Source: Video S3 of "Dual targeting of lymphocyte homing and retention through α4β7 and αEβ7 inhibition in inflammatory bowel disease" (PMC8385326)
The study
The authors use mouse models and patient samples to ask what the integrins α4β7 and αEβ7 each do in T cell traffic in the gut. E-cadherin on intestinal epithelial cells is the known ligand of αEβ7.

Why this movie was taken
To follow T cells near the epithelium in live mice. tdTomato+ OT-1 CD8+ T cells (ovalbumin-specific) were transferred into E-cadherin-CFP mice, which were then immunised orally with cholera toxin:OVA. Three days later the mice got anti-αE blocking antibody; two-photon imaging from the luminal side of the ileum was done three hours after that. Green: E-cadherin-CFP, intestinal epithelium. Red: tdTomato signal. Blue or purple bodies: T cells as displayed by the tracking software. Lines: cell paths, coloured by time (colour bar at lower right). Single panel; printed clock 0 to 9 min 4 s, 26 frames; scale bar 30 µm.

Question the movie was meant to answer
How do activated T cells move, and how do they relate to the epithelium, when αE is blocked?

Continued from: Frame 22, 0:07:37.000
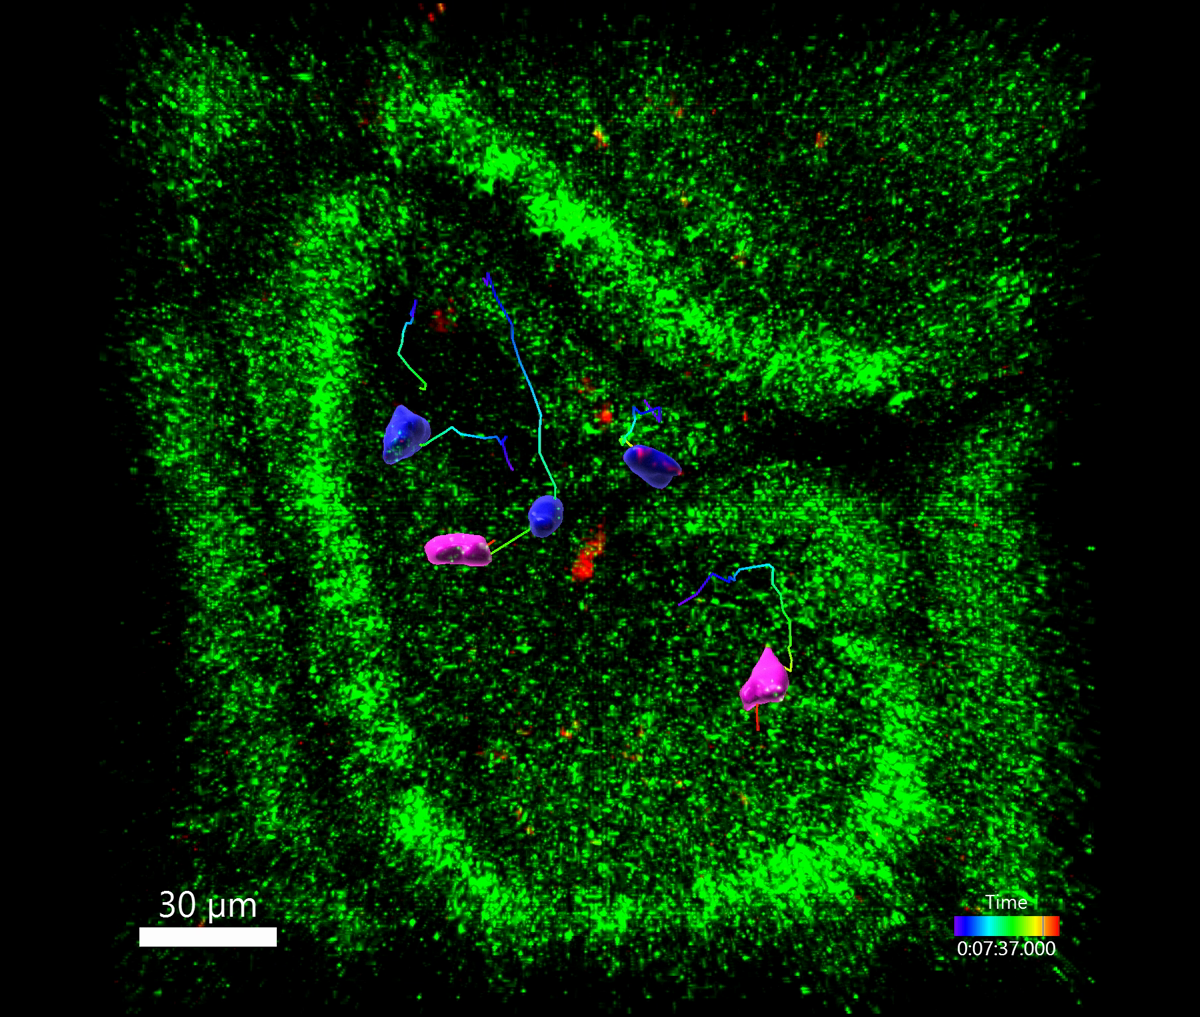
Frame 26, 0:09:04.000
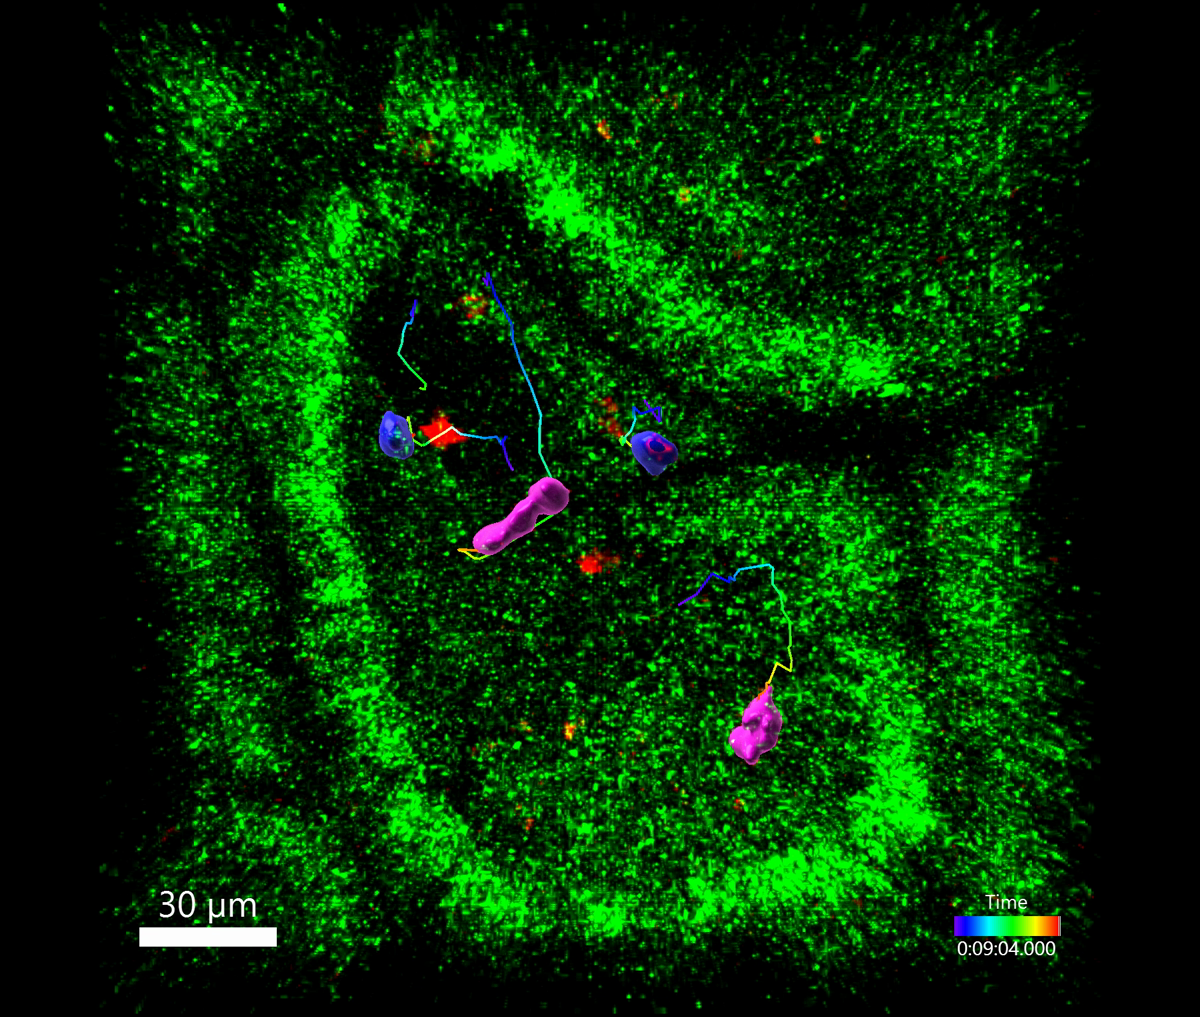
Under αE blockade, OT-1 cells keep meeting and separating in the villus core. The probable runner reverses away from the lateral wall and returns about 8 µm toward the round cell. By 9:04 one body of about 25 µm spans both positions, so this is probably a second contact or merged rendering.

Beside the lateral wall, the compact body becomes two-lobed by 8:21 and separates into two cells by 8:43. Division is unlikely, since two cells had converged there. The nearer cell ends about 7 µm from the E-cadherin band; the other is still present as tdTomato signal, although no longer rendered.

The cell beside the fold advances about 10 µm with its tail behind and briefly forks at the front, so it now extends protrusions without stopping.

Across the movie, treated cells crawl, turn, come close to epithelium and move off again without clear entry into a bright band. The central cell is the exception to certainty: it overlies a fainter E-cadherin wall throughout, and the flattened view cannot say whether it is within, above or below it.

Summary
A villus is a sleeve of E-cadherin-joined epithelium around a lamina propria core, where activated CD8+ T cells crawl by amoeboid movement. αEβ7 binding to E-cadherin is thought to help hold them at the epithelium. Here, three hours after anti-αE, OT-1 cells still migrated inside the villus. From about 0:43 to 4:00 one cell ran about 42 µm after drift correction (roughly 13 µm/min), from the fainter wall near the narrow end into the core, and met a paused round cell. They separated by 5:48, and one cell, probably the runner, moved toward the lateral wall, stalled about 13 µm short, then turned back by 9:04. Beside the inward fold, two cells joined and parted by 2:54; one then lay close against the fold's E-cadherin band, moved along it and left, alternating lobed and single-front shapes. Of two cells beside the lateral wall, one came within about 4 µm and moved away again; they overlapped from about 6:10 and separated by 8:43. No tracked cell clearly entered a bright E-cadherin band. Merged outlines, and a probable label switch at the fold, make several identities uncertain.

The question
Partly. Under αE blockade, activated T cells crawl in bursts, pause, turn and meet one another (0:43, 1:49, 3:59, 6:10). They also come near epithelium: one reaches or nearly reaches the fold's band (about 2:54 to 3:38), one stays about 4 µm from the lateral wall until about 4:00, and another stalls and turns back. None is seen to settle there. In the isotype-control movie, two followed cells moved at similar net speed (up to about 11 µm/min over comparable spans), so no slowing is evident here. One of them reached an E-cadherin band by about 10:09 and overlay its thin end for roughly the last two minutes. That is the contrast expected if αE prolongs contact, but it rests on one cell and a longer movie. Antibody occupancy is invisible, flattened depth blurs true distance, the central cell overlies a fainter wall throughout, and several tdTomato bodies were not tracked. Pooled 3D distances and contact times are needed.

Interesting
1. The probable runner returns toward the round cell after leaving it (contact or overlap from about 4:00 to under 5:48, again at 9:04), and the round cell stays parked for nine minutes. It may sit beside an antigen-presenting cell or chemokine source. Confidence is low, since chance or merging could explain it. Test with a CD11c reporter, a calcium sensor in OT-1 cells, and mice not given OVA.

2. Cells reach or approach epithelium at two places and then move off. Without available αE they may lack a hold on the epithelium, or basement membrane may be a barrier to control cells too. In organoids, αE-deficient T cells slowed only inside the epithelium (PMC8152227), so αE may matter after entry. Leaving is fairly clear; the cause is a guess. Test by labelling collagen IV and measuring 3D distance and dwell time under isotype, anti-αE and αE deficiency.

3. The cell beside the fold slows when multilobed (6:10), but advances with a forked front later. Competing protrusions may aid turning rather than always halting it. Confidence is low to moderate, because the early forked body included another cell. Test with Lifeact-labelled, sparsely transferred cells and faster imaging.

